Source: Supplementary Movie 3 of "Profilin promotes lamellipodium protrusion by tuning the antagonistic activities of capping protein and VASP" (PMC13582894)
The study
The authors use CRISPR/Cas9 gene disruption in B16-F1 mouse melanoma cells, plus mathematical modelling, to test how the actin monomer-binding protein profilin and other actin regulators work together at the cell edge. They focus on lamellipodia (thin, flat sheets of branched actin at the front of moving cells) and on microspikes (actin bundles embedded in them).

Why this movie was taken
It is part of the basic description of cells lacking profilin 1 (Pfn1). It is high-magnification time-lapse phase contrast with no fluorescent marker, so grey levels do not report any particular protein. Four panels side by side, labelled left to right: B16-F1 (wild type), Pfn1-KO#6, Pfn1-KO#10 and Pfn1-KO#20 (three independent knockout clones). According to the general methods, cells for microscopy were plated on laminin-coated glass. The printed clock runs from 0 to 300 sec; 61 frames, so about 5 s apart. Scale bar 20 µm.

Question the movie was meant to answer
How do the edges of cells with and without profilin 1 look and behave over time, and do they differ?

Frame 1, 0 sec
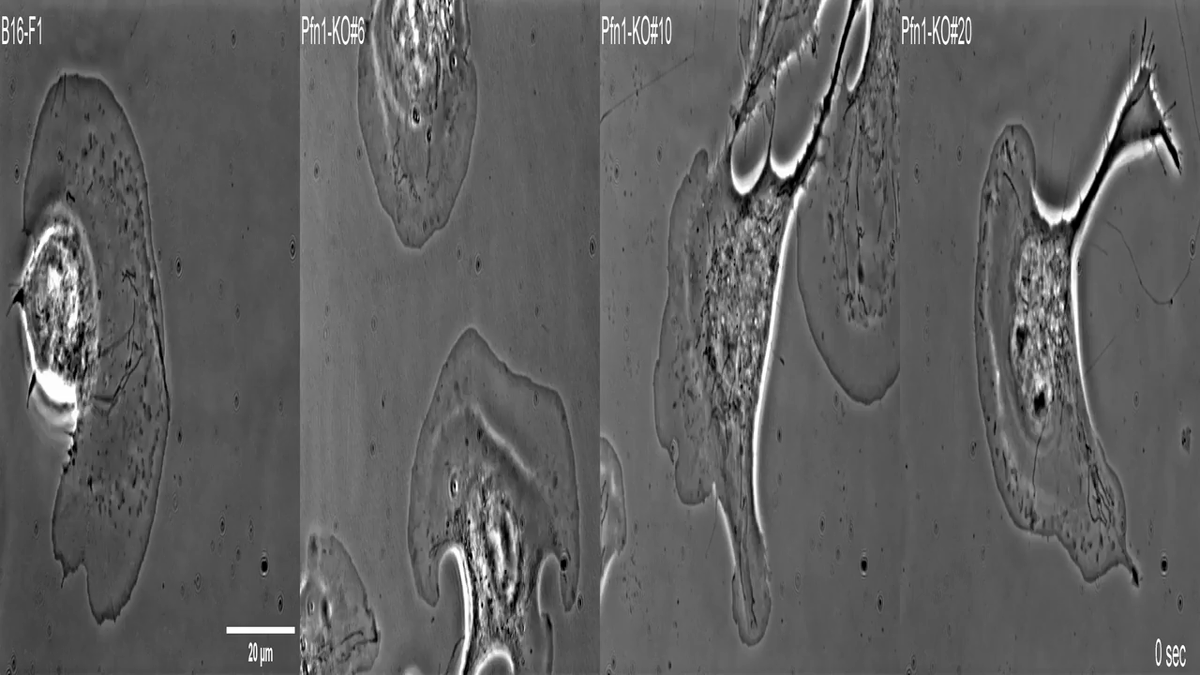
A B16-F1 melanoma cell on laminin crawls by pushing out a flat actin sheet. At the membrane, Rac signalling activates the WAVE complex, which turns on Arp2/3 to branch new filaments; Ena/VASP proteins and formins elongate them, and microspikes bundle some into embedded rods (PMC7239657, PMC5364437). Growing barbed ends push the membrane forward while the network flows rearward, disassembles and returns monomers. Profilin 1 normally binds much of that monomer pool, blocks spontaneous nucleation and delivers ATP-actin to barbed ends, especially through formins and Ena/VASP. Removing it tests whether an edge can still be built, and how fast it advances.

At time zero all four panels contain polarized cells. The wild-type cell spreads a broad crescent ahead of its thick, phase-bright body. A dense line runs along part of its front and ends at a slight corner, probably a small fold. The short dark specks are probably adhesions or small organelles, the threads probably mitochondria, and a few fine lines at the edge may be microspikes. The knockout cells also have thin, spread fronts, so losing profilin 1 does not abolish flat protrusions. Clone #10's front looks narrower and more uneven, and the #10 and #20 cells keep long, taut rear extensions, but this could be ordinary variation. The panels are squeezed sideways about 2.25-fold, so the scale bar holds only along the width and speeds must be compared after correction.

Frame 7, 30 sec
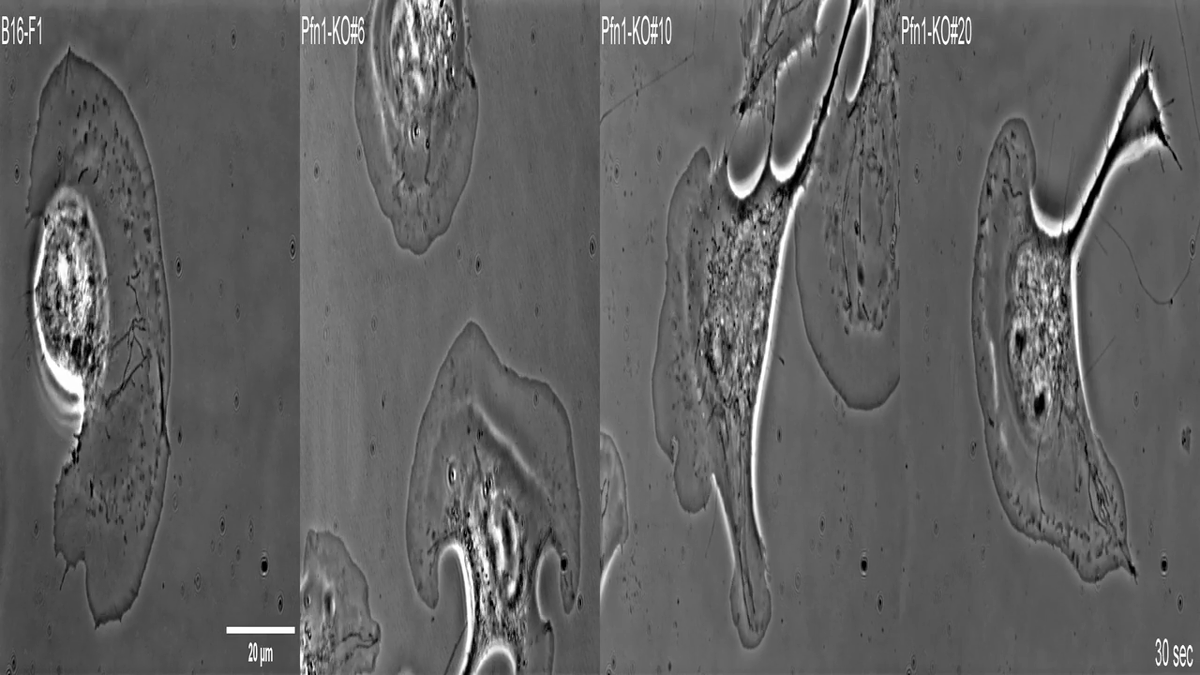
The wild-type cell is pulling in its rear while its front advances steadily. Two pointed attachments held the back of the cell body at time zero. The lower one shrinks by 15 s and is gone by 20 s, and the upper one thins to a thread by 30 s. The rear apex then lies 4 to 5 µm closer to the front, whereas the leading edge gains nearly 2 µm. This fits myosin II tension building against laminin adhesions until they give way, with elastic recoil adding speed, though neither myosin nor adhesions are labelled here. The dense line and corner on the front shift about 4 µm sideways along it, suggesting a moving fold where a faster stretch of edge meets a slower one.

Most knockout edges also move outward, by about 0.5 to 1 µm: the upper clone #6 cell, the middle of #10's main front, #10's neighbour and the #20 crescent. Edge growth therefore continues without profilin 1, probably on remaining polymerizable actin and other monomer-binding proteins, although these stretches gain less than the wild-type front. The long rear extensions of #10 and #20 stay attached. Thirty seconds is too short to rank protrusion rates.

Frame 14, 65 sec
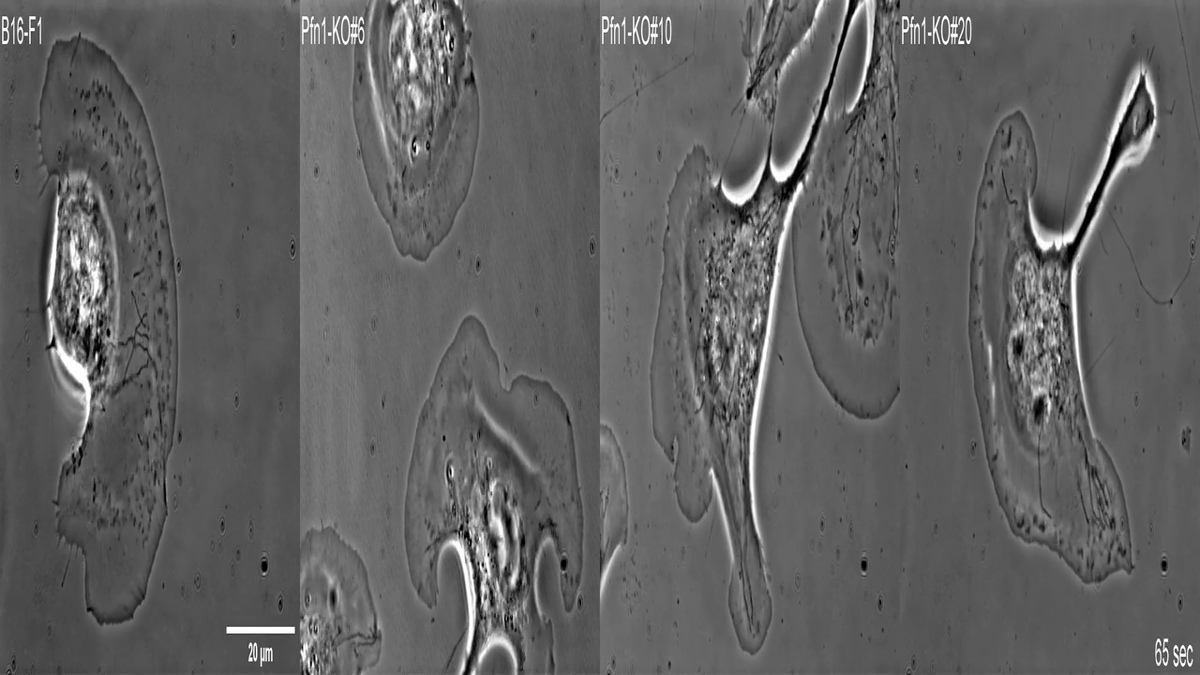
The wild-type cell is now translocating steadily rather than snapping forward. Its body gains about 3.5 µm while the front advances roughly 2 µm, so the rear is still catching up. A new pointed tether appears on the rear margin by 50 s, suggesting that adhesions keep resisting as contractility, probably from myosin II, pulls the body. The fold on the front travels about 8 µm sideways toward one lateral end. The edge it has passed advances briskly while the edge ahead of it lags, so fast protrusion is probably spreading laterally along the sheet.

The knockout fronts advance about half as far. Both clone #6 cells, the #20 front, the middle of #10's main front and #10's neighbour each gain roughly 0.5 to 1.2 µm, while the lower part of #10's main front gains less. In the lower clone #6 cell, one short stretch starts to pull back at about 45 to 50 s and forms a notch while the edge on one side of it moves outward, so local assembly there probably lost to retrograde flow or contraction.

The #20 tail loses one corner attachment between about 40 and 50 s and narrows, but remains anchored. Its nucleus shifts less than a micrometre along the crescent.

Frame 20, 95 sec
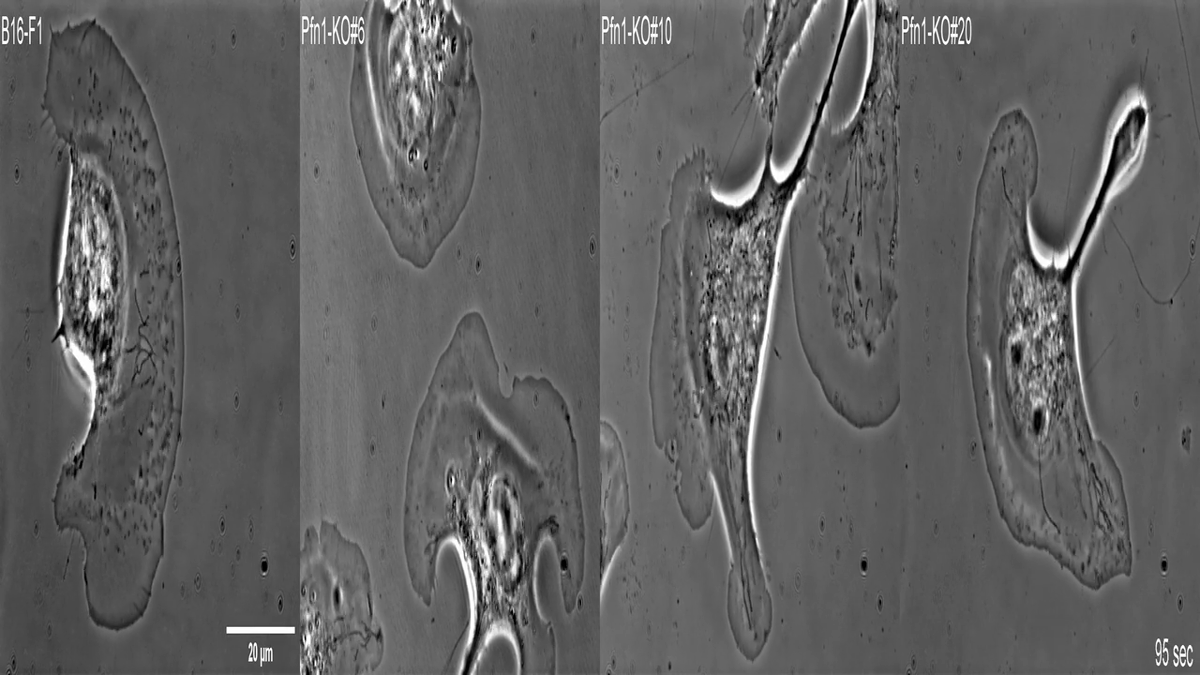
The #20 cell begins reeling in the anchored end of its tail. The bulbous end has hardly moved until about 70 to 75 s, then starts to slide, with its largest single step about 1 µm by 80 s and 3 to 4 µm covered by 95 s. This onset suggests that tension has broken one group of adhesions while others slip, since the shaft stays taut. The nucleus shifts about 1 µm along the crescent, slightly more than the front advances. A pointed corner at one end of its crescent also rounds off, while the edge beside it pushes outward.

The wild-type cell keeps crawling, its front gaining roughly 2 µm and its body about 3 µm. The rear tether is drawn forward without breaking, and the margin above it straightens as the body lengthens, consistent with contractile tension between remaining anchors. The fold on the front moves another 6 µm toward the lateral end.

Other knockout edges still assemble, but more slowly: clone #6's upper cell, #10's neighbour and the middle of #10's main front each gain about 1 µm. The clone #6 notch deepens by about a micrometre while the margin beside it stays in place, so protrusion there remains locally uneven.

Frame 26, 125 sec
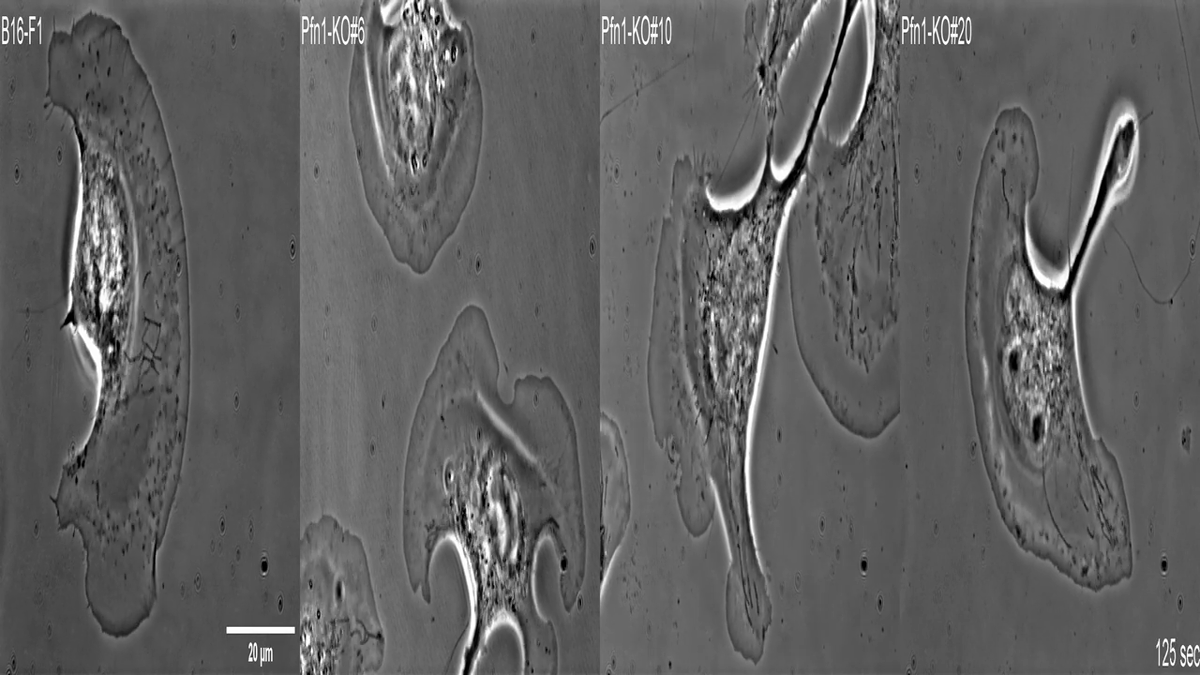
The #20 cell is withdrawing the base of its tail as well as the anchored end. The web where body tapers into tail draws in by about 3 µm, while the bulb narrows and slides about 4 µm after it, leaving a fine thread that is probably a retraction fibre. The movement is gradual, suggesting contraction and membrane recovery at the base while the remaining adhesions slip or peel slowly. The nucleus moves about 1 µm along the crescent, away from the tail base, and the front gains less than half a micrometre.

The wild-type cell keeps crawling steadily. Its front gains nearly 2 µm and its rear margin about 3 µm, while the tether still holds but is dragged forward. The fold on the front advances about another 6 µm sideways, and the stretch of edge it has just passed speeds up. Fine lines cross the sheet behind the edge and fit microspikes. The probable mitochondrial threads move and rearrange with the cell.

Clone #6's cells gain a little under 1 µm, and #10's neighbour and the middle of #10's main front about 1 µm, so these profilin-deficient edges advance at roughly half the wild-type rate or less. The clone #6 notch deepens toward the bright ridge at the base of the sheet.

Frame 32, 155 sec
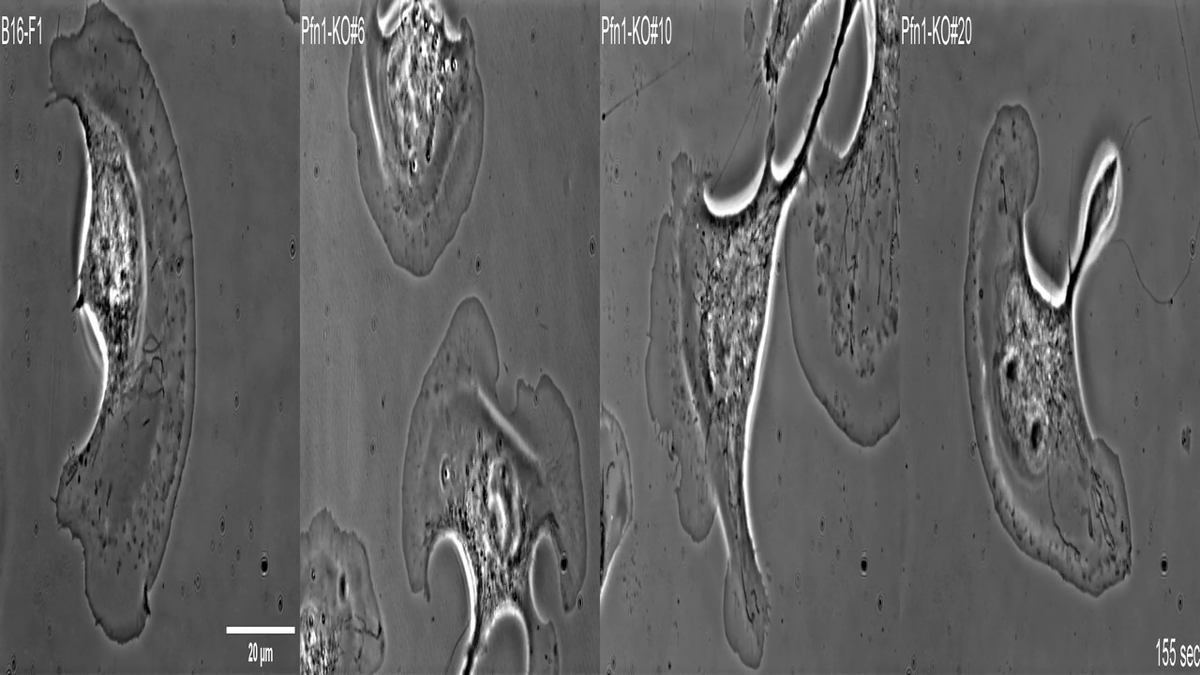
The #20 cell keeps reeling in its tail, and the far end now moves steadily. The bulb slides about 6 to 7 µm toward the body and becomes spindle-shaped as the shaft shortens, leaving a longer curved thread behind, probably a retraction fibre. Most strong adhesions there have probably gone, so contraction and membrane tension can drag the end against weak residual attachment. The base recedes about 2 µm, and the nucleus slides about 1 µm along the crescent, while the front gains only about half a micrometre, so rear recovery still isn't coupled to rapid advance.

The wild-type front gains another 1.5 to 2 µm, with body and tether following. The fold that has been travelling along the front slows as it nears the lateral end and condenses into a dense, pointed indentation, where the fast-advancing front meets the slower side lobe. Wild-type edges are therefore not uniformly smooth either.

In the lower clone #6 cell the notch nearly reaches the bright ridge at the base of the sheet, and a second indentation opens beside it from about 140 s. The lobe between them is old margin holding its position, so retraction is spreading sideways. Clone #10's neighbour and the middle of its main front each advance about 1 µm.

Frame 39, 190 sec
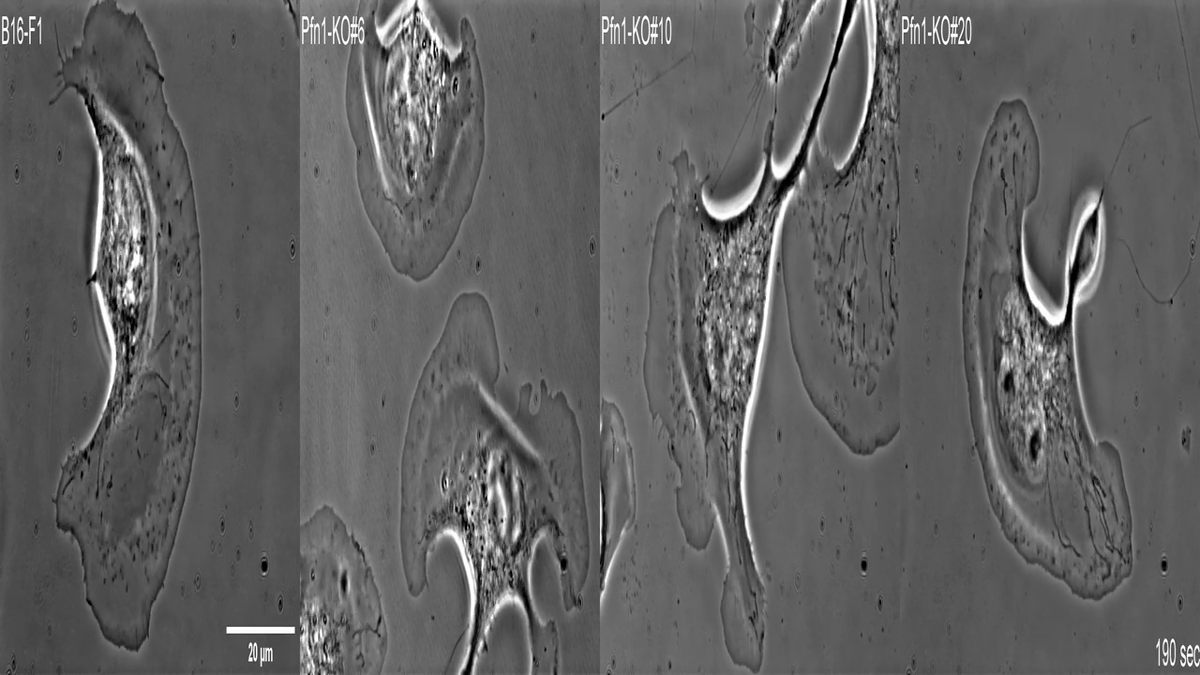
The #20 cell keeps recovering its tail without carrying its body toward the front. The far end slides about 8 µm toward the body, a little faster around 170–180 s, and rounds up as the shaft shortens; thin threads still mark its old path. The base recedes too, and the nucleus slides a little over 1 µm along the crescent, while the front gains less than a micrometre. Contraction and membrane tension are therefore probably gathering in the rear and shifting the body sideways, so releasing a tail need not speed up the front.

The wild-type front gains about 2 µm and its rear margin about 3 to 4 µm, still dragging the tether. Several fine spikes now trail one lateral end, probably retraction fibres. At the other end the travelling fold merges into the side lobe and its indentation disappears, so the edge there is continuous again.

In clone #6's lower cell the second indentation deepens by a few micrometres, leaving parts of the old margin standing as lobes whose tips do not move. The sheet between them is being withdrawn rather than rebuilt. Clone #10's neighbour advances a little over 1 µm, and the middle of its main front about 0.5 to 1 µm, while the front's lower end has stopped.

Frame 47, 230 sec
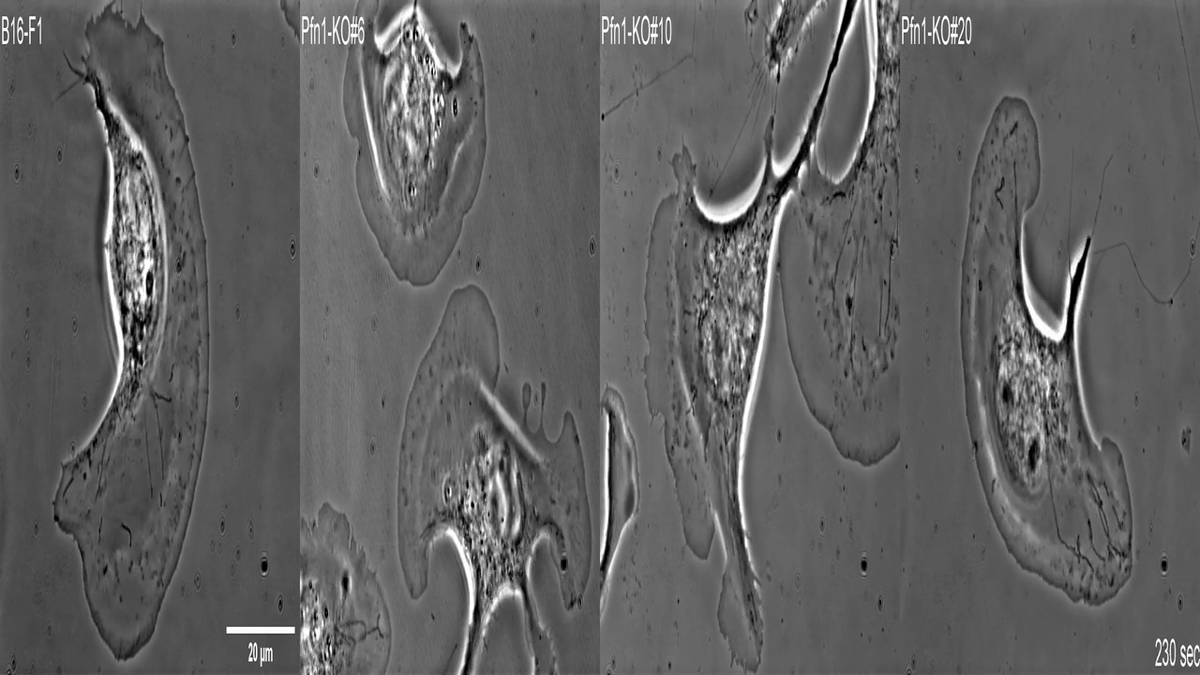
The #20 cell gathers more of its tail in two phases. Until about 215 s the far end slides roughly 4 µm toward the body, then it nearly stops. From then on the bulb thins into a dark, tapered spike, so its cytoplasm probably drains into the body under cortical tension while the tip is held again. Fine threads beyond the tip, probably retraction fibres, may provide that hold. The nucleus slides a little over 1 µm along the crescent, about twice the main front's gain.

The wild-type rear tether, dragged along since about 50 s, lets go around 200–210 s. The margin becomes smooth and gains 3 to 4 µm while the front gains a little over 2 µm, with no visible surge, so front advance still looks independent of rear release. A much smaller point forms at another place on the rear margin by 220 s.

In clone #6's lower cell, the sheet retracts fast, by about 5 µm in one pocket, and the old lobes become stalked knobs whose tips stay put. The remaining flank does not advance, so the gap widens sideways. Clone #10's neighbour gains 1 to 2 µm. The upper part of its main front gains about 1 µm, but the lower part stalls and begins to withdraw.

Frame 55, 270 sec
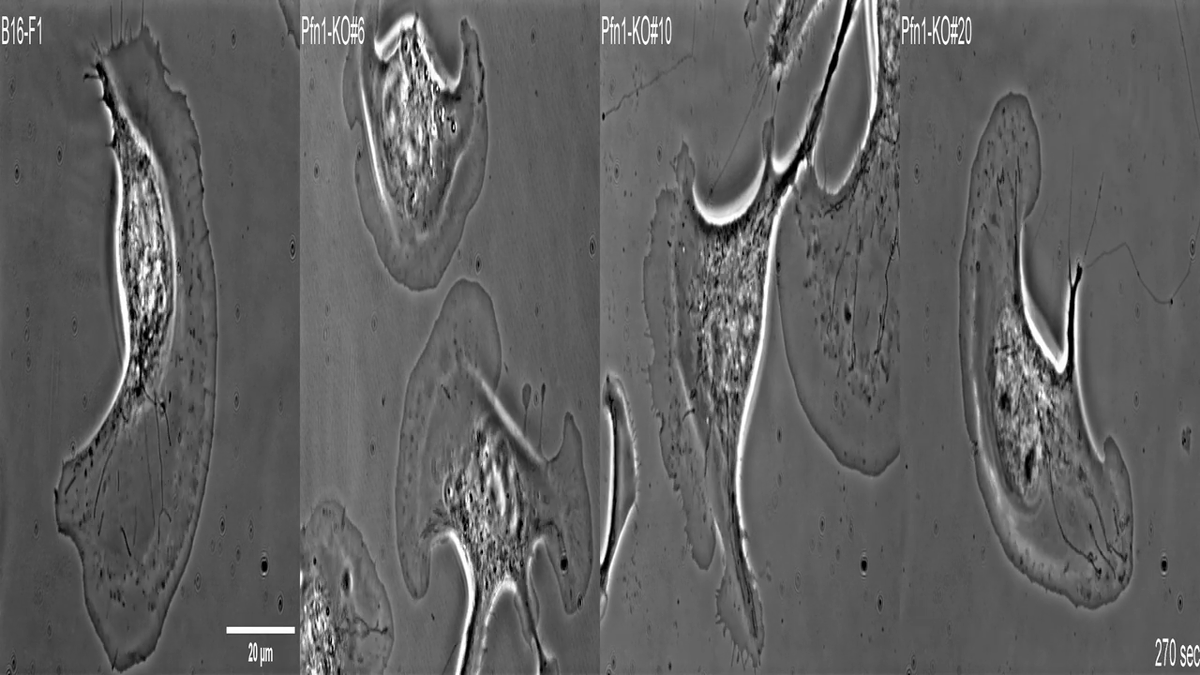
The wild-type cell couples steady edge growth to another small rear release. Its front gains about 2.5 µm and its rear margin about 3 µm. The tiny point that formed on that margin after the large tether let go disappears by 265 s, while another spur, nearer the spiky upper end, persists. That end draws back, leaving upright threads that are probably retraction fibres, and by 265 s a toothed step appears where it meets the advancing front. Short lines across the sheet fit embedded microspikes.

The #20 tail slides again from about 235–240 s, so its hold was temporary. Over about 4 µm it empties into a narrow stalk, leaving several fine threads, probably retraction fibres, while the web recedes by about as much. The nucleus slides a little over 1 µm along the crescent and the front gains about half a micrometre.

Clone #10's main front stalls in its middle and withdraws 1 to 2 µm lower down. Its margin and one end are now fringed with short spikes, which are probably bundles or fibres exposed as the sheet draws back. Its neighbour advances a little over 1 µm. Clone #6's fronts gain under 1 µm, and the stalked knobs in the widening gap shrink to beads on threads, the last remnants of the withdrawn sheet.

